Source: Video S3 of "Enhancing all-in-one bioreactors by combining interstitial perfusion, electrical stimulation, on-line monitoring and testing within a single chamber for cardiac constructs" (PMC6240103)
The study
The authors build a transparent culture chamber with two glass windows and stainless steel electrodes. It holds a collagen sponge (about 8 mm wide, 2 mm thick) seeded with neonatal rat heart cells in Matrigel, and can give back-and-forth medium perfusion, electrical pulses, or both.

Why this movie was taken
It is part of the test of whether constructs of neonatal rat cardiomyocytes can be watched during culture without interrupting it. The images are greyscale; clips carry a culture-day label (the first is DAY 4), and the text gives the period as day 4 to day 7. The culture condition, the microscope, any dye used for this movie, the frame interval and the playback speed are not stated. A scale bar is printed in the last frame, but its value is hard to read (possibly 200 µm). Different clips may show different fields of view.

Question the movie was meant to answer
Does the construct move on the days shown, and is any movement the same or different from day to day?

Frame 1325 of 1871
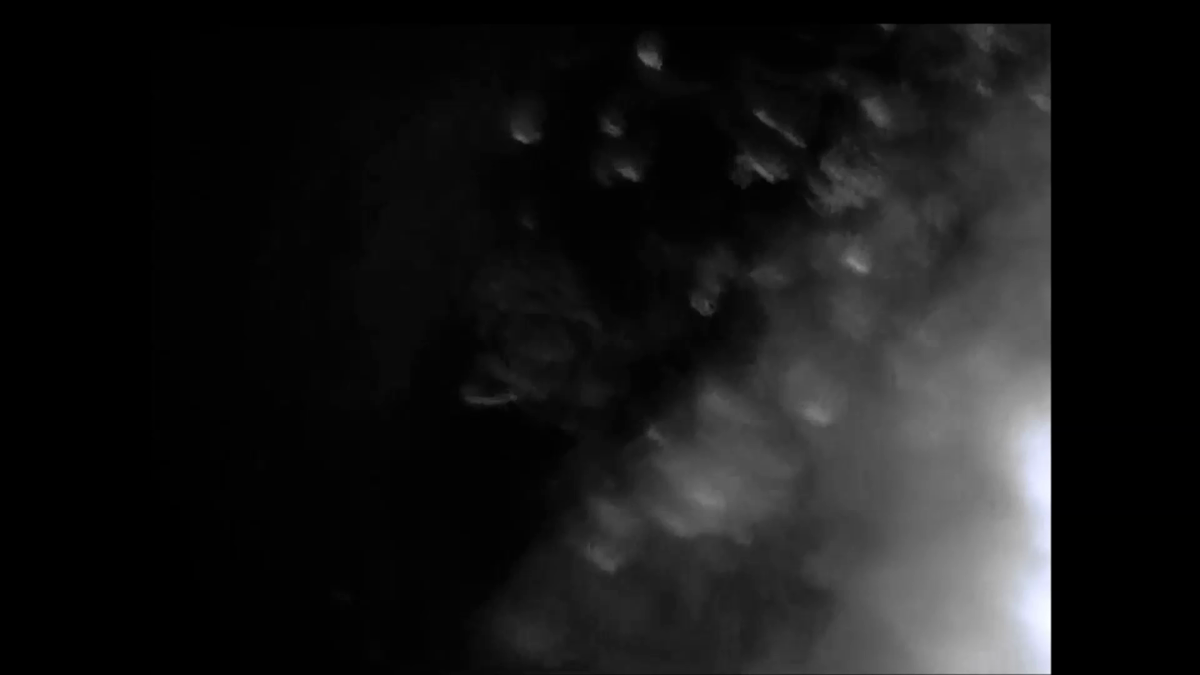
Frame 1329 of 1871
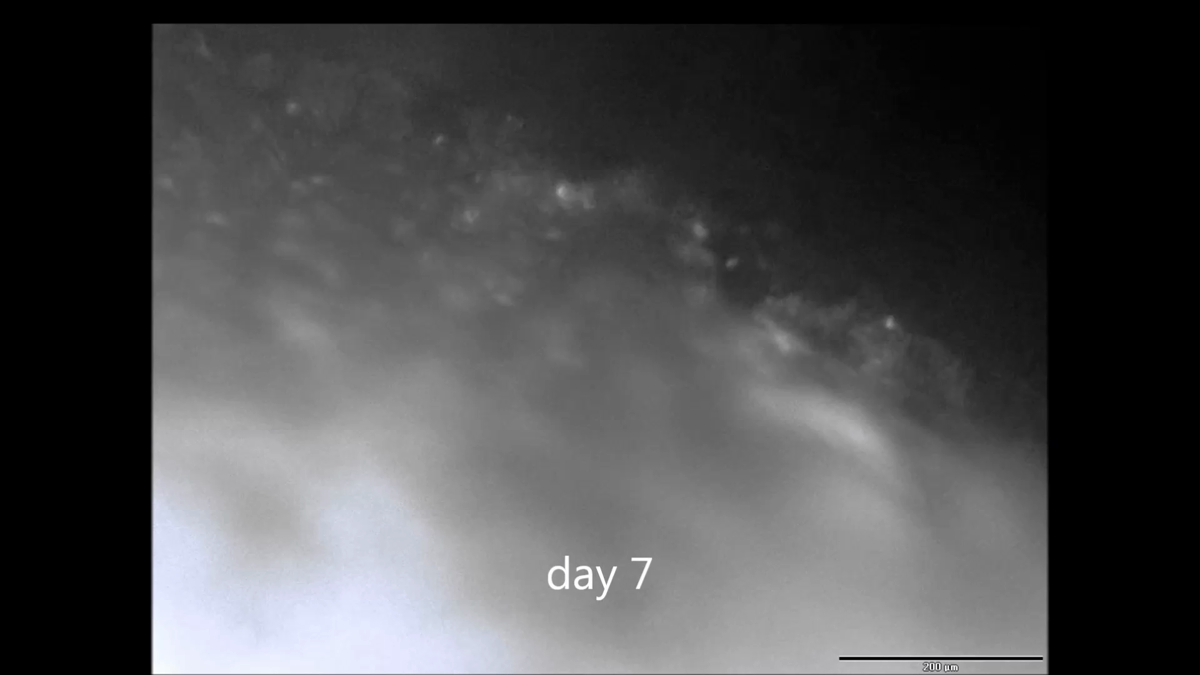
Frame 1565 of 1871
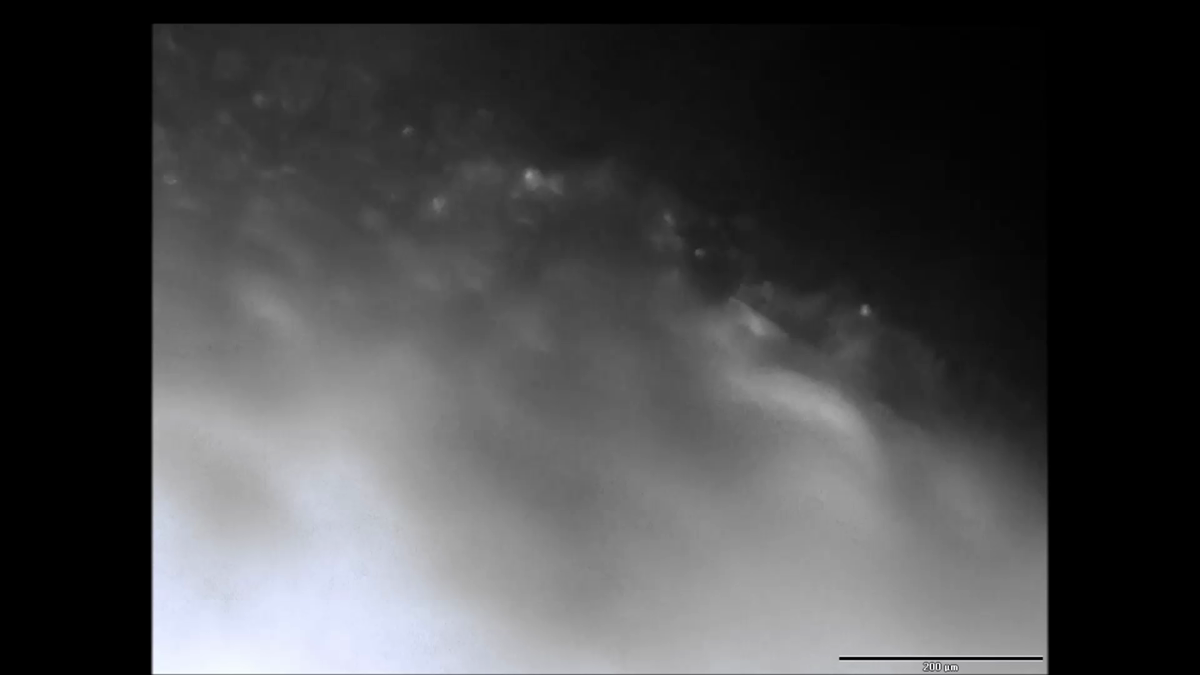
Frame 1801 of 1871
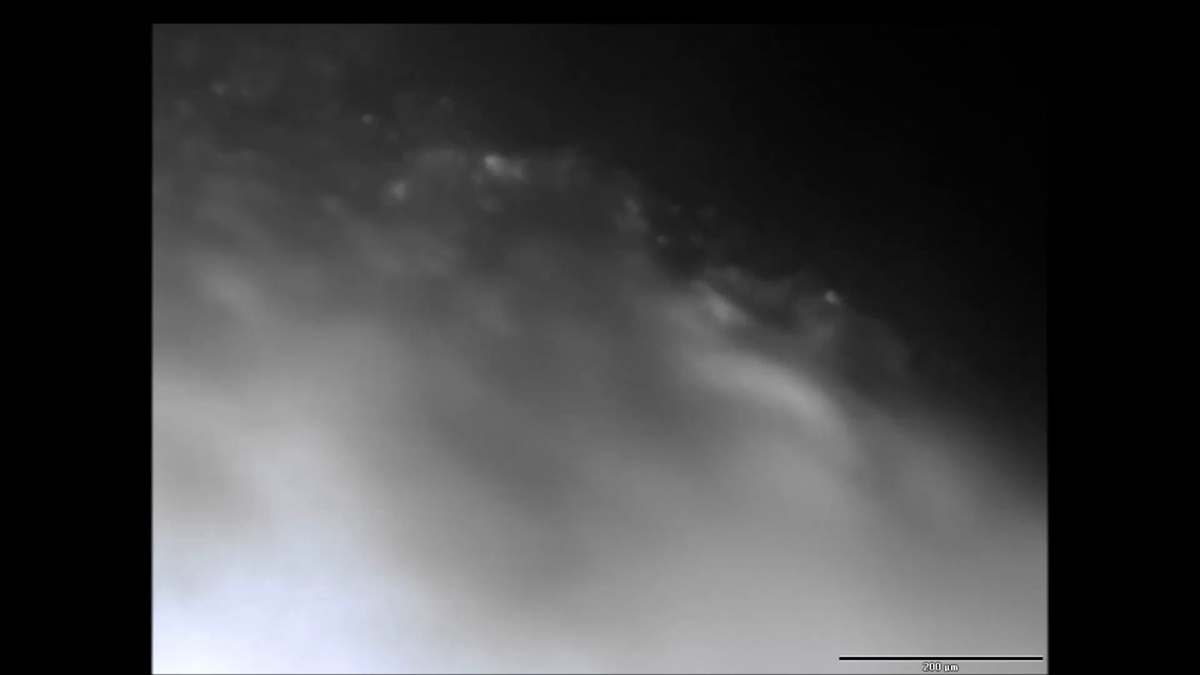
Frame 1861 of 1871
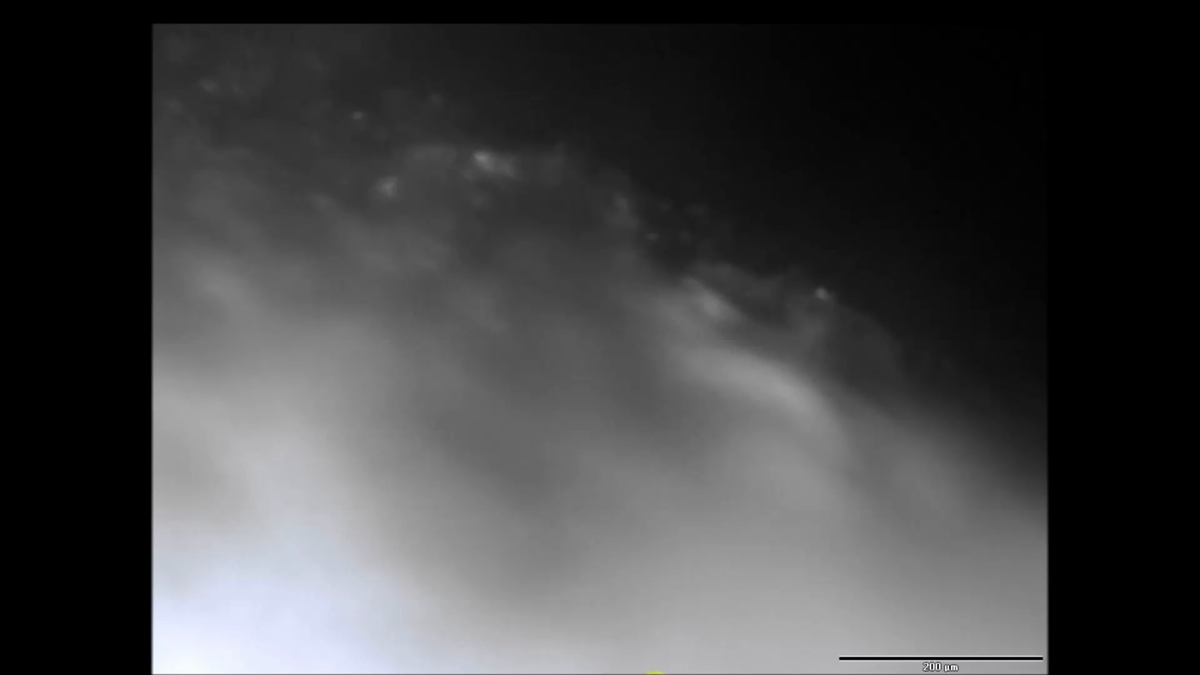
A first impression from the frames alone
Beating slows gradually, then stops abruptly at nearly full amplitude. Seen: the beat interval lengthens from about 19 to 21-22 frames while excursion stays near 10 µm at the margin and 15 µm at the fold. No further beat follows frame 1749, although about five were due by frame 1861. Inference: excitation stopped recurring before the contractile machinery weakened. Candidates are a tiring pacemaker region, the end of a burst, light damage, or stimulation switched off. Rat fibrin-based heart tissue is known to beat in bursts with quiet periods (PMC4160570). The background mentions no pause in culture.

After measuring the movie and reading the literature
Heart tissue slows slightly, then suddenly stops beating
In one day 7 clip, a lab-grown patch of rat heart tissue beats 21 times, slowing by about one tenth, then stops abruptly after a beat of nearly full strength and stays still to the end of the movie; an ordinary pause is the likeliest reason, but the cause was not tested.

On culture day 7 a patch of neonatal rat heart cells beats 21 times and then stops. This is one event in one clip. The cause cannot be tested from the file: there is no voltage or calcium signal, test pulse, restart, or log of light, temperature or pacing.

The stop is solid. Of 88 tiles, 45 have beating clear enough to judge. All 45 show the last beat, near frame 1745, and none beats afterwards. Artificial beats of 0.5 px added to the still period are recovered; the real record holds at most 0.22 px, against 7-14 px earlier. About five beats are missing. A held frame is rejected because tissue keeps drifting under a fixed scale bar. The clip is a screen recording, but the cursor appears only about 90 frames after the last beat.

The slowing is real but less tidy than first described. Intervals go from 18.9 to 21.0 frames (p 0.002-0.005). The first ten show no trend, the last ten alone are not significant, and the final interval is shorter than those before it. Amplitude at the fold is unchanged by the direct measure (ratio 1.00), but a template fit gives 0.88-0.90, without significance. So 'nearly full amplitude' holds; 'no weakening' is not shown.

A large last beat and a whole-field stop suggest that the recurring trigger failed before contraction did. That is inference; a block between this field and an unseen pacemaker would look the same. I put an ordinary pause or burst end at 50%. Stress from staining and off-line fluorescence viewing is at 33%: brightness between beats falls about 5%, which may be bleaching or drift. Against stress, Video S2, also calcein-stained and off-line on day 7, neither slows nor stops. The same control also counts against frequent pauses. Days 5 and 6 keep about 17 frames per beat; Video S1 is not testable. Pacing switched off is unlikely, since the supplement calls this spontaneous beating.

The source text passages, Methods, all five figures and the supplement do not report it. The kind of behaviour is known: rat engineered heart tissue alternates 8-10 s bursts with 30-40 s silence (PMC4160570), and rat monolayers pause for over 3 s (PMC4452796). What remains is one example in a collagen sponge with modest slowing first. The extra relaxation of 2-5 px after the stop is weak. The result is ordinary; its use is as a warning that a short clip may misstate how steadily a patch beats.

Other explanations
1. Handling or imaging stress (cooling, halted flow, light): probability 0.33. For: the patch was stained with calcein AM and viewed off-line on a fluorescence microscope after removing the chamber; slowing increases during the recording; relaxed-phase brightness falls about 5%, which could be bleaching. Against: Video S2, also calcein-stained and off-line on day 7, beats on without slowing, as do days 5 and 6, though their light dose is unknown. No published report of this was found.

2. Conduction block from a pacemaker outside the view: probability 0.07. Fits the all-field stop and cannot be tested here.

3. Pacing switched off: probability 0.04. The caption says spontaneous; intervals drift; no log exists.

4. Frozen frame, splice or playback change: probability 0.03. The movie is a screen recording (highlighted cursor at frame 1837), but content drifts under a fixed bar.

5. Loss of focus or operator disturbance: probability 0.03. Tracking correlation stays 0.98-0.99; the cursor appears about 90 frames after the last beat.

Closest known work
Nearest: PMC4160570 (opened, passages read). Neonatal rat engineered heart tissue beats in bursts of 8-10 s at 4.4-4.6 Hz with 30-40 s of inactivity, with 50 nM epinephrine. Same: spontaneous on-off beating in rat engineered tissue. Different: fibrin-based strips, higher rate, repeated cycles; slowing before the stop is not described in the passages read.

PMC4452796 (opened, passages read): rat monolayers with pauses over 3 s, and pauses between faster bursts; samples with a pause 0.05 on glass and 0.24 on one PDMS grade. Same: pauses without drug. Different: 2D.

PMC9541716 (not opened; abstract opening only): beating variability in murine cultures.

Left as new: only one instance in a collagen-sponge patch, with slowing of about 11% before the stop.

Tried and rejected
Held last frame: frame differences nearly vanish with jumps about every 30 frames, but drift continues under a fixed bar. Slower playback: not supported by drift, which is uneven. Beats persisting elsewhere in view: 0 of 45 testable tiles. Too-weak-to-see beats: 0.5 px would have been recovered. My earlier statement of no bleaching was too strong: it averaged beat phases; relaxed-phase brightness falls about 5%. My earlier statement of no run-down was also too strong: one method allows a 10-12% loss, not significant. Isolated 16 and 24 frame intervals shrink but do not vanish in the template fit (15.4-22 frames), partly from 4-frame sampling. The topleft tracker hit its search limit after about frame 1740 and was not used.

